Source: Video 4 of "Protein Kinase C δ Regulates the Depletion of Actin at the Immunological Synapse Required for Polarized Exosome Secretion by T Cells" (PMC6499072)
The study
The authors reduce or alter PKCδ in human T cells and examine traffic of multivesicular bodies (MVB), exosome secretion and actin at the contact with an antigen-presenting cell. PKCδ is activated by the lipid diacylglycerol (DAG).

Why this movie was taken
To test a DAG sensor, then use it with an MVB marker. Cells are living J-HM1-2.2 Jurkat cells, which carry a human muscarinic receptor. Two videos are joined. First: U.DAG2 (left, green; built to fluoresce more when it binds DAG) and GFP-C1bPKCθ (right, green, labelled PKCθ; a DAG-binding comparison sensor without that built-in brightening). Carbachol (500 µM; acts through the muscarinic receptor) and PMA (100 ng/ml; a DAG mimic) are added at times labelled in the frames. Second (labelled TCR): a cell dropped on an anti-TCR-coated coverslip, CFP-CD63 (left, cyan; MVB) and U.DAG2 (right, green). Time-lapse fluorescence microscopy. Each video has its own printed clock in minutes; the first opens at 0 min, the second ends at 228 min. Scale not given.

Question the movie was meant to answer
Do the brightness and distribution of each DAG sensor, and the arrangement of CD63 vesicles, change during stimulation, and if so when and where?

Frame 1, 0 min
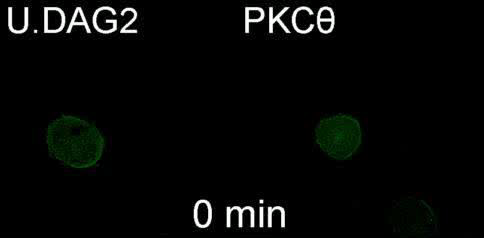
These Jurkat T cells carry a human muscarinic receptor, so carbachol can drive phospholipase C without engaging the T-cell receptor. From other work, phospholipase C splits the membrane lipid PIP2 into IP3, which releases calcium, and DAG, which stays in the membrane and recruits proteins with C1 domains, including PKCδ. DAG kinases and lipases then remove it, so a receptor-driven signal can fade. PMA occupies the same C1 site but is metabolised slowly, so it should give a more lasting response.

The two sensors read this lipid differently. GFP-C1bPKCθ can report DAG only by moving from cytosol to membrane, whereas U.DAG2 should also brighten on binding. Carbachol and then PMA will test both.

At 0 min, with no stimulus labelled, the cells look unstimulated. GFP-C1bPKCθ fills its rounded cell dimly and diffusely with only a faint edge, as expected of a mostly unbound probe; a neighbour is fainter still, probably because it expresses less. U.DAG2 is also dim, with a slightly stronger rim along one side. That rim could reflect basal DAG or simply sensor resting at the plasma membrane. The small dark gap inside this cell is probably a vacuole or other compartment that excludes the sensor.

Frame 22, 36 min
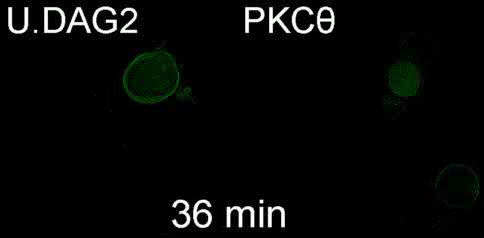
Carbachol, labelled from 17 min, gives a brief U.DAG2 response, as expected if the muscarinic receptor makes DAG at the plasma membrane through phospholipase C. The rim begins to brighten by 19 min, is about 40% brighter at 22 min than just before the label, and is nearly back to its earlier level by 36 min, when it still outlines most of the cell. In HEK cells a related Upward DAG sensor also gains about 45% and then fades over minutes (PMC3422227). Part of the change here is probably focus: GFP-C1bPKCθ, which cannot brighten on binding, gains about 15% when both cells are displaced at 17 min, and the U.DAG2 cell itself drops out of view at 33 min. Some rim was already clear at 6 to 12 min, so resting sensor or basal DAG contributes.

The U.DAG2 cell bulges at 24 min, flattens along one side by 31 min and is round again at 36 min, probably through cortical actin remodelling.

GFP-C1bPKCθ stays mostly diffuse but draws a thin edge at 20 to 26 min, with a bright internal spot at 20 to 22 min. That suggests slight translocation. Its cell then nearly vanishes from 27 to 34 min together with its faint neighbour, which points to defocus.

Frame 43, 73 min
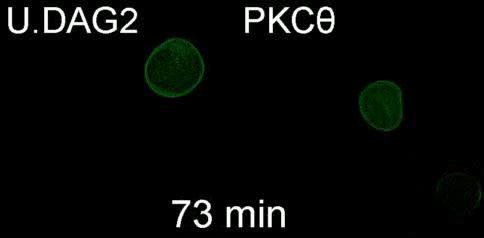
The early carbachol response has largely subsided, and the U.DAG2 cell is now brightening slowly. At 41 to 48 min its rim is only slightly stronger than before carbachol; by 73 min, about 56 min after the label, it is roughly 30% stronger than before carbachol and still outlines the whole cell. In HeLa cells Gq receptors drive PIP2 breakdown that peaks and then settles within 3 to 8 min to a weaker steady state (PMC8138763), so low continuing DAG production is plausible. Rising sensor expression or a shift in focus could look the same. No PMA label has appeared, so the sensor's maximum is untested.

This cell extends a short tail at 41 min, draws it back to a blunt point by 48 min and is nearly round by 73 min, probably through cortical actin and myosin contraction.

The brighter GFP-C1bPKCθ cell is back in view, supporting defocus as the cause of its earlier loss. The internal spot seen at 20 to 22 min is present again at 41 min, so it is a standing compartment; it spreads by 48 min and gives way to a faint line, perhaps Golgi-region membrane or a nuclear fold. A thin edge is a little clearer from about 55 min, but much sensor stays inside, so translocation is at best partial. The neighbour's rim fades, through declining DAG, bleaching or focus.

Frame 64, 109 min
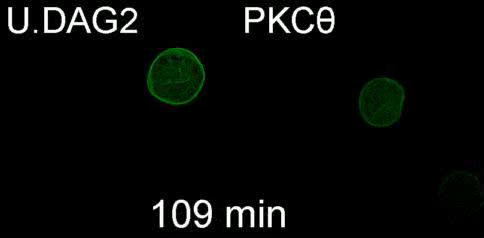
The U.DAG2 cell goes on brightening long after carbachol. Its rim gains about another third between 73 and 109 min, most quickly at 73 to 80 min, and its interior rises in step. GFP-C1bPKCθ in the other cell dims slightly over the same time, so brighter illumination is unlikely to be the cause. Slowly accumulating DAG could explain the gain, but because rim and interior rise together, rising sensor expression or a shift in focal plane fits at least as well. No PMA label has appeared in these frames, so I would not credit PMA.

Inside this cell, a small compartment that excludes sensor appears at 80 min, looks larger and partly outlined by 97 min, and is replaced by two or three smaller gaps by 104 to 109 min. These are probably vacuoles or swollen endosomes moving through the focal plane. A thin internal line, clear from 97 min, probably marks a nuclear-envelope fold or other internal membrane; DAG there is possible but unproven.

The GFP-C1bPKCθ cell keeps one flattened, slightly indented side and a largely diffuse sensor. Its edge stands out a little more only as the interior dims, so sustained translocation is not evident. Its neighbour is too faint to judge.

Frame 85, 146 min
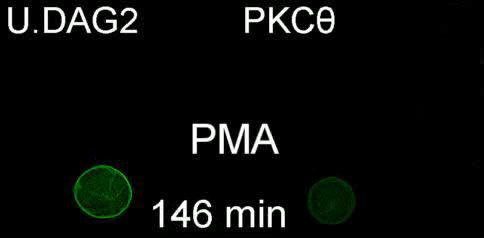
PMA is labelled from 142 min, so this frame lies within the label period, and neither cell yet shows a response. U.DAG2 still outlines its whole cell 129 min after carbachol. Its rim is about a quarter brighter than at 109 min, but much of that gain was present by about 128 min, before the label, and the interior rises too, so focus or rising sensor level could explain it as well as DAG. The sensor-free gaps fade by about 133 min while the internal lines persist and look branched by 146 min, more like folds of a nuclear or other internal membrane than transient vesicles.

The GFP-C1bPKCθ cell keeps its side indentation until about 127 min, then rounds up by 133 min, probably as cortical tension evens out or as a different part of the cell comes into focus. Its sensor dims and stays diffuse, through bleaching or defocus, with no clear translocation.

Both cells shift the same way between about 121 and 133 min, indicating sample displacement rather than migration; the faint neighbour is lost from view.

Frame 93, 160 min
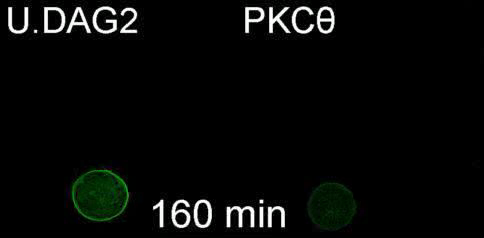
PMA has not produced a clear extra response in either cell by 160 min, 18 min after its label first appeared. In HEK cells PMA at a higher dose moved another C1-domain protein, RasGRP1, to the plasma membrane within 2 minutes (PMC3749120), so the silence is informative. U.DAG2 keeps its continuous rim over a dimmer interior, without a brightness step. Its membrane-bound pool may already be near its limit after carbachol, or much of the rim may be resting sensor that does not depend on DAG. Slow PMA delivery or mixing is also possible.

Inside this cell, the branched lines fade from about 151 min and are largely gone by 160 min, leaving diffuse, slightly grainy sensor and small dark gaps near the edge. The membrane folds I proposed have therefore either rearranged or left the focal plane.

GFP-C1bPKCθ remains dim and diffuse with only a faint edge. Because this probe must translocate to report binding, it gives no support for strong PMA capture yet, although its weak signal could hide a small shift.

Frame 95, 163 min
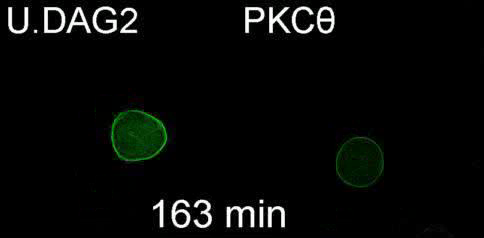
GFP-C1bPKCθ now shows its first convincing sign of moving to the plasma membrane. Still diffuse at 161 min, by 163 min it draws a thin, continuous rim around a darker interior. This probe does not brighten on binding, so gaining edge while losing interior is what redistribution should look like. It comes about 21 min after the PMA label first appeared but within about 2 min of an abrupt displacement of both cells at 161 min. A similar jump accompanied the carbachol label, so handling of the chamber may have delivered or mixed PMA only now. The displacement could also have changed the focal plane, so the rim needs to persist.

U.DAG2 brightens by about 20% at both rim and interior at 161 min, but GFP-C1bPKCθ brightens by about the same fraction at that moment. The shared step is therefore more likely focus than sensor binding. Its cell goes from round to a blunt triangle by 163 min, perhaps through cortical actin and myosin remodelling or mechanical disturbance. A fine internal line is visible again, favouring membrane folds that had left focus rather than disappeared.

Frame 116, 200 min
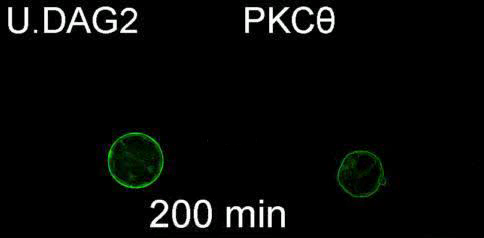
PMA, or PMA together with the disturbance at 161 min, has moved both sensors onto membrane. GFP-C1bPKCθ completes its shift fastest: a strong rim surrounds a nearly empty interior by 165 to 167 min, about 4 min after its first thin rim began. The rim persists to 200 min and total signal barely changes, so this is true translocation rather than a focus shift. From about 172 min the sensor also marks internal patches and strands, leaving a dark region that is probably nucleus, while the rim weakens by about a third. PMA, which crosses membranes, has probably reached the ER, Golgi or endosomes, though endocytosis could contribute.

U.DAG2 responds in the same period. Its rim brightens by about a third between 163 and 170 min, while its interior falls steadily, to about half by 182 min. A free pool therefore remained after carbachol, weakening my idea of near-saturation. Whole-cell signal does not rise, so redistribution explains the rim without proving the built-in brightening. The second PMA label, at 186 to 191 min, adds no clear rim gain, as expected if the sensors were already occupied. Small U.DAG2 patches appear by 194 to 200 min.

The GFP-C1bPKCθ cell's edge roughens from about 186 min and carries a small bleb by 200 min, probably from PKC-driven cortical remodelling or stress.

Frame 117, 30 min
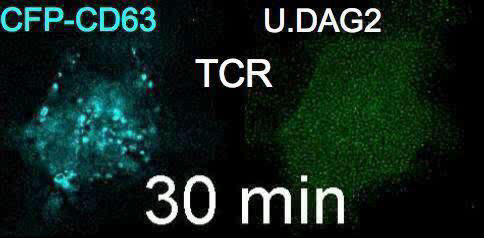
A different cell is now responding through its own T-cell receptor, so this is a new baseline, not a continuation of the PMA response. In other T cells, an engaged receptor activates PLCγ1, which makes DAG at the contact; DAG and PKCs then help polarise the centrosome and MVBs there. By 30 min this cell has an angular, broad outline, consistent with actin-driven spreading on the anti-TCR surface.

CFP-CD63 marks many separate vesicles, mostly loosely grouped in the central region, with others near the edges and a tight cluster at one corner. The MVBs have therefore not gathered into one compact pool. A few look like rings, as expected if CD63 labels the limiting membrane of enlarged endosomes.

U.DAG2 is dim and fairly even across the cell, without a rim or focal patch. If the focal plane lies at the contact, membrane seen face-on would look like this too, so local DAG production remains undecided.

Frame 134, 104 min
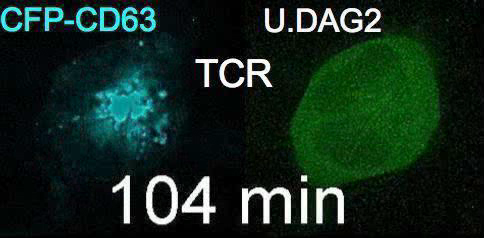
The T cell is now gathering its MVBs from a scattered population into one central cluster, the step that in other T cells goes with polarisation. CFP-CD63 vesicles remain spread through the centre and edges until about 56 min. Ring-like vesicles crowd together by 65 min, although many still line the cell edge, then pack into a dense core by 91 to 104 min while the periphery empties and the spread of CD63 falls by about a third. In other T cells, secretory vesicles converge on the centrosome as dynein pulls it toward the contact (PMC7177964), which is probably happening here. The core is too bright to resolve, so clustering cannot be separated from fusion, and neither its approach to the contact nor exosome release is shown.

U.DAG2 brightens gradually by about 40% over the same period, and from about 74 min a broad peripheral band surrounds a dimmer interior. TCR-driven DAG could explain this, though focus or the nucleus excluding sensor could contribute. Faint U.DAG2 specks, clearest at 47 to 74 min, tend to fall on CD63 vesicles; they could be DAG on endosomes or CFP bleed-through.

The outline smooths from angular to oval, probably as cortical actin reorganises.

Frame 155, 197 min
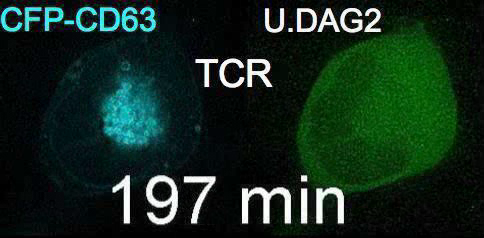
The T cell completes its MVB gathering and holds the vesicles in one compact cluster. Packing is not steady: the CFP-CD63 cluster loosens into separate vesicles at 109 to 118 min, then tightens from 122 min and is compact by 148 to 166 min as most outlying vesicles disappear, probably through dynein transport toward the centrosome. As its bright core flattens, many ring-like vesicles are resolved by 179 to 197 min, so clustering without wholesale fusion now looks likelier. Total CD63 signal hardly changes, so the flattening is more likely spreading or focus than bleaching or vesicle loss.

CFP-CD63 also traces the cell edge faintly, along one side from about 126 min and around most of the cell by 153 to 166 min. MVB fusion with the plasma membrane would deliver CD63 there, but a higher focal plane could reveal the same outline; no fusion event is seen.

U.DAG2 climbs to a maximum at 140 to 148 min, about 60% above its level at 30 min, then falls by roughly 5% to 197 min. It fills cytoplasm around and beside the cluster, bordered by dim lobes. The dim interior I described earlier is therefore probably a lobed nucleus excluding sensor rather than a DAG pattern. A diffuse brighter zone overlies the MVB cluster at 131 to 148 min, but it may be cytoplasm between nuclear lobes or CFP bleed-through, so it is not proof of DAG on the MVBs.

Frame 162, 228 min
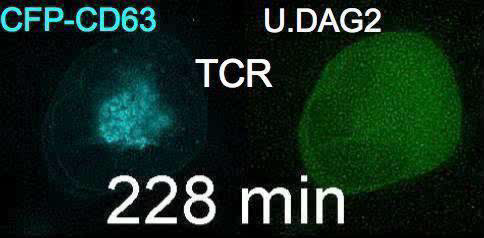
The T cell keeps its MVBs gathered to the end at 228 min, so clustering is a sustained state in which the pool still rearranges. The CFP-CD63 cluster is rounded at 201 min, elongates by 206 to 214 min, then broadens and puts out a side lobe by 223 to 228 min, ending with about a quarter more area than at 197 min but little change in total signal. The vesicles are therefore spreading within the pool, or its edge is defocusing, rather than being lost in bulk. Small ring-like vesicles remain visible within it, further supporting clustering over wholesale fusion. Dynein probably holds them near the centrosome while kinesin and nuclear movement reshape the pool; one edge flattens beside a dim U.DAG2 lobe, as if the nucleus limits it.

A CD63-bright spot near the cell edge at 214 min is gone by 219 min. Secretion is possible, but so is movement out of focus.

U.DAG2 still fills the cytoplasm without a focal patch at the MVBs. It continues the slow decline that began after about 148 min and its rim softens, through declining DAG, bleaching or focus. The cell also loses its pointed corner by 201 min and stays rounded, probably as cortical actin relaxes.

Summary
In these T cells, receptors that activate phospholipase C should make DAG, which recruits C1-domain proteins to membranes; PMA occupies the same site more lastingly. After carbachol (17 min), the U.DAG2 rim rose about 40% by 22 min and was nearly back by 36 min, then brightened slowly to 146 min with the interior rising too. GFP-C1bPKCθ stayed mostly cytosolic, with only a thin edge. PMA was labelled from 142 min, but nothing clear followed until both cells were abruptly displaced at 161 min. GFP-C1bPKCθ then formed a thin rim at 163 min, had a strong rim and nearly empty interior by 165 to 167 min, and marked internal membranes from about 172 min. The U.DAG2 rim strengthened at 163 to 170 min while its interior fell by about half by 182 min. A second PMA label (186 to 191 min) added no clear rim gain.

In the TCR-stimulated cell, CFP-CD63 vesicles were scattered at 30 min, crowded together by 65 min, formed a dense core by 91 to 104 min, loosened at 109 to 118 min and were compact by 148 to 166 min. They stayed clustered to 228 min, probably held by dynein near the centrosome. U.DAG2 brightened about 60% to a maximum at 140 to 148 min, then declined slowly.

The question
The movie answers this partly. MVB rearrangement is clear: CD63 vesicles go from scattered at 30 min to one central cluster by 91 to 104 min, still present at 228 min. Redistribution of both sensors to membrane after PMA is also clear: GFP-C1bPKCθ within about 4 min (163 to 167 min), U.DAG2 with an early rim gain and slower interior loss. U.DAG2 gives a transient rim gain after carbachol that GFP-C1bPKCθ does not match, consistent with DAG, though focus shifts overlap it. The built-in brightening of U.DAG2 is not isolated by PMA: both sensors step up by about 20% with the displacement at 161 min, and U.DAG2's whole-cell signal does not rise afterwards. During TCR stimulation U.DAG2 brightens and weakly matches CD63 vesicles, but bleed-through or cytoplasm between nuclear lobes could explain that, so no DAG patch at the MVBs is established. One or two cells per condition, with no unstimulated control or pre-contact baseline, cannot tie these changes firmly to DAG.

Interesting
First, both sensors respond only after the displacement at 161 min, some 20 min after the PMA label, and a similar jump accompanied carbachol. I suspect PMA was delivered or mixed only then; confidence is moderate. Perfusion with a tracer dye in the PMA solution would test it.

Second, PMA moves GFP-C1bPKCθ to internal patches and strands after the plasma membrane (172 to 200 min). PMA may reach ER, Golgi or endosomes, or surface membrane may be internalised. I am fairly sure of the redistribution, unsure of its identity. Organelle markers, a non-binding C1 mutant and endocytosis block would test this.

Third, the MVB cluster loosens, re-tightens and later spreads while ring-like vesicles remain visible and total CD63 signal stays nearly constant. This suggests a dynamic balance of motors rather than wholesale fusion or bulk loss; confidence is moderate. Imaging centrosome and microtubules, with dynein or kinesin inhibition and three-dimensional stacks, would test it. A faint CD63 trace of the cell edge, and an edge spot lost between 214 and 219 min, leave limited MVB fusion possible, but focus explains both equally well.

